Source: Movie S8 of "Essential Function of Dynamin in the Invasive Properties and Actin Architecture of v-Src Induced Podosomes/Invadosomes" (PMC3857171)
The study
The authors ask what the GTPase dynamin does at invadosomes, actin-based adhesion structures that degrade matrix and can assemble into rings (rosettes). They use v-Src-transformed mouse embryonic fibroblasts, dynamin gene deletion, re-expression of tagged dynamins, and acute inactivation with KillerRed (KR), a red fluorescent photosensitizer that makes reactive oxygen species locally when illuminated.

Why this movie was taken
It is a specificity control for photoinactivation. The cell is a dynamin 1/dynamin 2 double-knockout v-Src fibroblast expressing both Dyn2-GFP and Dyn2-KR. The caption says an invadosome ring is present. Imaging is paused for about 45 s of irradiation to inactivate Dyn2-KR; the frame at which this happens is not stated. Widefield fluorescence, three panels: two inverted greyscale single channels (dark = bright signal), apparently Dyn2-GFP left and Dyn2-KR middle, and a colour merge right (GFP green, KR red, overlap yellow-orange). The panel order is inferred, not labelled. Stated rate 0.066 Hz, about 15 s per frame. No clock or scale bar in the frames.

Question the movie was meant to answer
When Dyn2-KR is irradiated in a cell that also has Dyn2-GFP, what happens to the invadosome structures and to the Dyn2-GFP signal there?

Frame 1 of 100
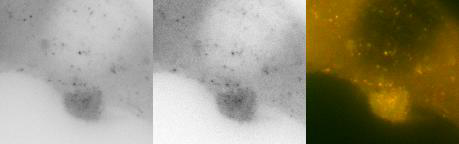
Dynamin 2 is a GTPase that assembles into helical collars; it is best known for cutting endocytic vesicles from the plasma membrane, and it also gathers at invadosomes, where it interacts with actin regulators. In v-Src-transformed fibroblasts, constant tyrosine kinase activity drives these actin-rich adhesions, which remodel within minutes, can organise into expanding rosettes, and degrade matrix. This fibroblast has lost its own dynamin 1 and 2, so the two tagged versions supply its dynamin 2.

At this moment the cell concentrates both in a dense, mottled patch at its margin, beside the region that excludes dynamin, probably the nucleus. The patch is filled rather than open-centred, but that does not contradict the ring in the caption: in a companion movie of this study (Movie S9), dynamin 2 dots at times fill the inside of a ring that paxillin still outlines. I will call it an invadosome cluster, since neither actin nor paxillin is labelled here. Smaller puncta across the cell are probably endocytic sites. Dyn2-GFP and Dyn2-KR mark the same patch and many of the same puncta, so the tags appear to share structures and perhaps mixed assemblies.

Irradiation should make Dyn2-KR release short-lived reactive oxygen species that damage protein very close by. The test is whether intact Dyn2-GFP can keep the invadosomes going, or whether damage spreads to it and the structure. Nothing here yet suggests disassembly.

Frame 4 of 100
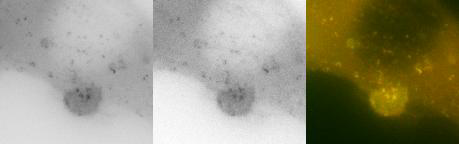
The invadosome cluster holds together over about 45 s while dynamin 2 redistributes within it. Its outer border draws in slightly and becomes rounder. The fine mottling gives way to a few coarse spots toward the cell-body side, with a faint denser rim. Both tags show these changes, so they probably reflect dynamin moving among actin-rich units that are turning over, though a small focus change could add to the coarsening. The rim is too weak to call a ring.

Elsewhere, puncta between the cluster and the presumed nucleus fade or shift between frames, as expected if endocytic sites are still assembling and resolving. A faint patch beside the nucleus becomes more distinct, possibly a small new invadosome.

Dyn2-KR weakens relative to Dyn2-GFP, gradually and across the cell. That fits KillerRed bleaching under ordinary imaging light better than selective loss from invadosomes. No abrupt drop marks the irradiation.

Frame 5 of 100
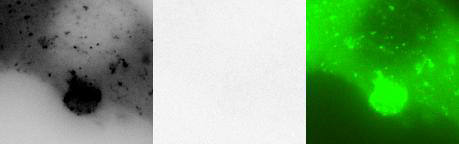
Irradiation almost certainly falls in this gap: Dyn2-KR fluorescence disappears across the whole cell, far more abruptly than the earlier gradual bleaching. The gap is therefore probably about 45 s or more. Loss of fluorescence shows that the chromophore was spent, so reactive oxygen species were probably released; it does not itself prove that dynamin lost function or left these sites.

The invadosome cluster survives this first test. Dyn2-GFP still fills nearly the same outline, and a dense extension now reaches toward the cell body where only faint puncta lay before. Discrete puncta also persist, some in new arrangements, so intact dynamin probably keeps assembling.

Dyn2-GFP signal rises about twofold over the cytoplasm, the nuclear region and the puncta alike. Recruitment to invadosomes would raise the cluster alone, and relief of energy transfer to KillerRed in mixed dynamin assemblies should favour puncta over diffuse dynamin. A uniform rise therefore most likely reflects changed exposure or display scaling. The cluster's interior is now saturated, so local enrichment and any ring remain unresolved.

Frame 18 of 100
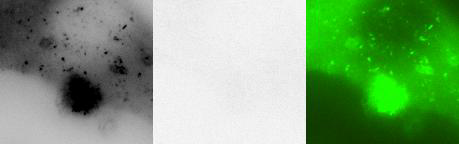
The invadosome cluster persists for roughly three more minutes after irradiation, so losing the KillerRed fluorophore has not triggered prompt collapse. Dyn2-GFP stays dense there while the shape keeps changing: the knobbly extension toward the cell body is absorbed or withdrawn, and the outline becomes more compact with a finely frayed edge. Gradual remodelling like this fits invadosome units still turning over, probably supported by intact Dyn2-GFP, although saturation still hides the interior. Dyn2-KR does not return, so there is no detectable unbleached pool refilling these sites.

Away from the cluster, an arc of puncta gradually consolidates into a denser patch, and the patch on the other side of the nucleus becomes smoother and rounder; both could be small invadosome groups. Discrete puncta still appear and vanish. Some near the nucleus now look like short rods, perhaps dynamin-coated tubules or moving vesicles. The margin is active from the start of this interval: a faint veil beside the cluster gives way, about halfway through, to a folded structure beyond the edge that keeps changing shape, probably a thin membrane ruffle.

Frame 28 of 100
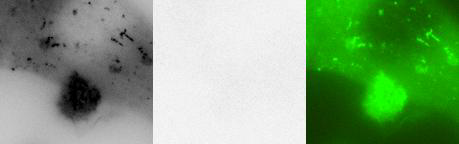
The invadosome cluster keeps remodelling about five to six minutes after irradiation, which argues against delayed collapse. It first frays and spreads toward the cell-free side, then rounds up, and finally extends a blunt tip toward the cell body. As saturation eases, Dyn2-GFP proves mottled across the whole cluster with no open centre. That fits many packed invadosome units, but dynamin dots can also fill the inside of a paxillin ring (companion Movie S9), so this does not exclude one. Dyn2-GFP dims through the cytoplasm, probably by bleaching, while the cluster keeps its excess over the cytoplasm, so nothing suggests selective loss from invadosomes.

Dynamin away from the cluster becomes more linear. Short rods beside the nucleus give way to longer, beaded or branching lines, and puncta gather beside the smooth perinuclear patch and stay there for over a minute. These could be dynamin-coated membrane tubules, or puncta aligned along cytoskeletal tracks. Damaged Dyn2-KR in mixed collars might slow scission and lengthen tubules, but that is a guess. Meanwhile the arc-shaped patch shrinks and fades, so its earlier consolidation was transient.

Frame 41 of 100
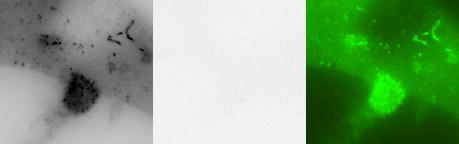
The invadosome cluster is still standing about nine minutes after irradiation, becoming slightly smaller and more compact as its blunt tip toward the cell body recedes. Dyn2-GFP now resolves into closely packed dots, clearest along the rim. They may be many small invadosome units, or dynamin puncta on membrane within one larger rosette; without an actin label the two look alike. General dimming has lowered saturation, so this clarity need not mean new assembly.

The membrane beside the cluster is active too. A soft lobe swells on its cell-free side, shifts along the margin, then gives way to a faint, ragged sheet reaching outward. This is probably a ruffle or thin protrusion, showing that the edge remains motile.

Near the nucleus, the branched dynamin line lengthens into a Y over about two minutes, then bends and partly separates. Bending favours a flexible tubule over puncta on a fixed track, without proving it. A row of spaced puncta also sharpens between the line and the patch across the nucleus; these may be beads on a tubule or vesicles along a filament. Slowed scission by damaged Dyn2-KR remains a guess.

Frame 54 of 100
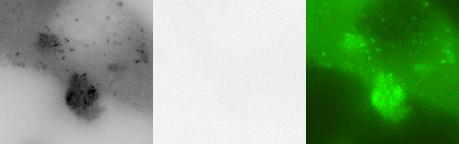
The invadosome cluster persists about twelve minutes after irradiation, but its Dyn2-GFP is becoming uneven. Dense groups of dots now flank a slightly paler, still mottled middle. This could be invadosome units thinning in the centre, an early step toward a ring, but it could equally be dynamin alone redistributing within an unchanged adhesion, as happens inside the paxillin ring of companion Movie S9. The middle is not clear, and no closed ring of dynamin has formed.

The edge keeps moving as well. The ragged sheet withdraws within about a minute, then a smooth, weakly labelled lobe swells from the cluster's cell-free side and ends up frayed. Its lack of dots suggests a ruffle or protrusion rather than new invadosomes.

Near the nucleus, the Y-shaped line shortens and thickens at its fork, breaks into beads, and is gone within about two minutes, leaving scattered puncta. That sequence fits a dynamin-coated tubule being severed or collapsing, though drift out of focus could contribute. It weakens my earlier guess of slowed scission: any delay was not lasting, and intact Dyn2-GFP probably still works.

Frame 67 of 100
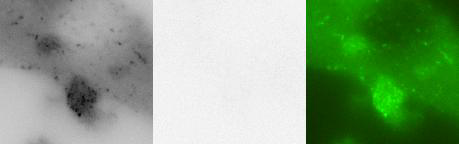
The invadosome cluster persists to about fifteen minutes after irradiation and spreads its dynamin more evenly. The dense flanks lose their lead and Dyn2-GFP settles into similar small dots throughout, so the paler middle I read as a possible first step toward a ring was transient. The brightest dots then line the cell-free border, their peak moving from one flank toward the tip over about two minutes. This probably reflects units turning over and assembling preferentially at that edge. Dyn2-KR stays undetectable, so the dynamin seen here is Dyn2-GFP.

The patch beside the nucleus grows while the marginal cluster holds its size: its dots line up briefly into streaks, and its dense area widens by roughly half. It may be a second invadosome group recruiting dynamin.

The margin keeps ruffling. The smooth lobe rounds up, narrows and shrinks, then a diffuse veil spreads from the same side, while a thin, folded sheet appears on the cluster's other flank and largely fades within about a minute. A short dynamin rod beside the cluster is reduced to dots within about 30 s, and new rods appear near the nucleus. Dynamin-coated membranes therefore probably still form and resolve, though scission itself is not visible.

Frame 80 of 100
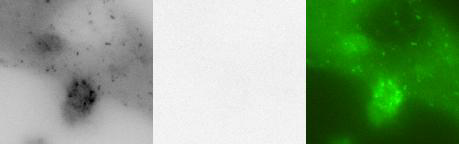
Dynamin in the invadosome cluster redistributes to one side nearly nineteen minutes after irradiation. Dyn2-GFP first loses its bias toward the cell-free border and evens out, so the preferential assembly I suggested there was short-lived. About two minutes in, coarse, bright dots build up along one flank, then along the cell-body side, leaving a slightly paler middle that still holds some dots. This is the most ring-like arrangement so far, but the rim barely exceeds the centre, and it may be a rearrangement of dynamin alone. Such local gains against a dimming cytoplasm suggest that intact Dyn2-GFP is still being recruited, with no sign of damage spreading from Dyn2-KR.

A thin dynamin line also reaches from that same flank into the cell for about a minute, then breaks into dots, as a dynamin-coated tubule might. A smooth lobe lengthens from the cluster's cell-free side, then swings toward the flank opposite the brightest dots. It remains nearly dot-free, as expected for a protrusion without invadosomes.

Short rods gather between the perinuclear patch and the cluster, then scatter within a minute or two. The patch stays broad but loses contrast late on and looks more diffuse, through either disassembly or a focus shift.

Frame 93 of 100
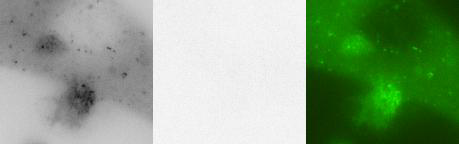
The invadosome cluster persists to about 22 minutes after irradiation, but the weak ring-like arrangement does not mature. Within about a minute, Dyn2-GFP dots refill the paler middle, so this opening was as transient as the earlier one. The one-sidedness, in contrast, lasts and deepens: dots thin out on the side facing the lobe and stay dense on the opposite flank, where some briefly line up as short strands, and the whole cluster shrinks by about a tenth. Units are probably being lost on one side while intact Dyn2-GFP still supports those on the other.

The smooth lobe meanwhile broadens into a ragged, nearly dot-free sheet with a frayed edge. Invadosomes thin where this sheet spreads, so the two might compete for actin or membrane, but that is a guess.

The patch beside the nucleus regains its dots, so its diffuse phase was not lasting disassembly, and it is now clearly larger than early in the movie. Puncta and a short rod still appear near the nucleus, suggesting that dynamin assembly continues. Dyn2-KR remains undetectable.

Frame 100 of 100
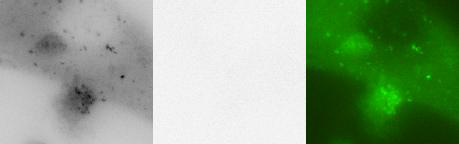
The invadosome cluster is still assembled about 24 minutes after irradiation. It still holds a similar number of coarse Dyn2-GFP dots, on the flank away from the lobe. The ragged sheet narrows to a round-tipped lobe, then shrinks to a diffuse veil within about a minute. Dots have not refilled the vacated side by the end, but with so little time to do so this says little about my guess that the sheet competes with invadosomes.

Dynamin assembly continues elsewhere. The rod near the nucleus lengthens, then kinks and branches, perhaps as a flexible tubule. A tiny dynamin ring beside the cluster condenses into one bright dot, possibly a membrane structure closing or collapsing. The perinuclear patch smooths again, consistent with reversible turnover or focus, but keeps its enlarged outline.

Overall, Dyn2-KR stays undetectable while Dyn2-GFP remains at remodelling invadosomes, more concentrated relative to the fading cytoplasm than before irradiation. Intact Dyn2-GFP probably sustains them without widespread collateral damage. Support comes from companion Movie S4, where irradiating Dyn2-KR in a double-knockout cell without Dyn2-GFP is followed by loss of the paxillin ring within about seven minutes. No open dynamin ring was resolved here, which does not rule out a ring of actin or paxillin.

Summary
Dynamin 2 gathers at actin-rich invadosomes and at membranes it can constrict and cut. In this v-Src fibroblast, Dyn2-GFP and Dyn2-KR, its only dynamin 2, start together in a dense marginal invadosome cluster and in scattered puncta, probably endocytic sites. During the first 45 s both tags rearrange together within the cluster. Between frames 4 and 5, Dyn2-KR fluorescence vanishes across the cell, marking the probable irradiation, and stays undetectable. The cluster persists for the remaining 24 minutes or so. Its Dyn2-GFP resolves into many small dots by about 9 minutes after irradiation, pales slightly in the middle near 12 and 19 minutes and refills each time, and is biased to one flank from about 18 minutes. The cluster ends about a third smaller than at its largest, while a patch beside the nucleus roughly doubles in area. Ruffle-like lobes extend and withdraw, and dynamin rods and branched lines form and disappear near the nucleus. Dynamin assembly and invadosome remodelling therefore continue, probably supported by intact Dyn2-GFP.

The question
After probable irradiation (frames 4 to 5), the invadosome cluster neither collapses nor loses Dyn2-GFP: frames 18, 41, 80 and 100 show it persisting and remodelling, and its excess over the fading cytoplasm ends higher than before irradiation. The companion movies give the comparison. In a double-knockout cell with Dyn2-KR and paxillin-GFP (Movie S4), the ring loses about a third of its contrast within three minutes and is unrecognisable by about seven. It persists with Dyn2-KR in a single-knockout cell (S7), with KillerRed alone (S5) and with non-KillerRed Dyn2-pTRFP (S6). Together these fit rescue by intact Dyn2-GFP without widespread damage from Dyn2-KR. Limits remain. Lost KillerRed fluorescence does not prove inactivation in this cell, each condition is one movie, and S4 follows paxillin rather than dynamin. The roughly twofold GFP rise across the gap is uniform, probably an acquisition or display change, so absolute intensity cannot be compared across it. The late shrinkage could be ordinary turnover or slow harm.

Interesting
1. Dynamin forms bending, branching lines near the nucleus (frame 41) that later break into beads. These may be tubules whose scission was briefly delayed by damaged Dyn2-KR. The lines are clear, but the cause is uncertain, with only four frames before irradiation. Test: image a membrane dye or endocytic markers, with irradiated Dyn2-GFP-only cells as controls.

2. The cluster twice develops a slightly paler middle (near frames 54 and 80), then refills. In companion Movie S9, dynamin dots fill and leave the inside of a paxillin ring that itself remains, so dynamin may cycle within a lasting adhesion rather than the ring forming and closing. I am moderately sure of this. Test: image Dyn2-GFP with actin or paxillin by TIRF, and measure dynamin exchange by FRAP.

3. A patch beside the nucleus roughly doubles in area (frames 6 to 93), dotted at some times and smoother at others, while the marginal cluster shrinks. It may be a second invadosome group growing, perhaps competing for dynamin. The growth is clear, the identity is not, and focus may explain the smooth phases. Test: take z-stacks with actin and an adhesion marker.

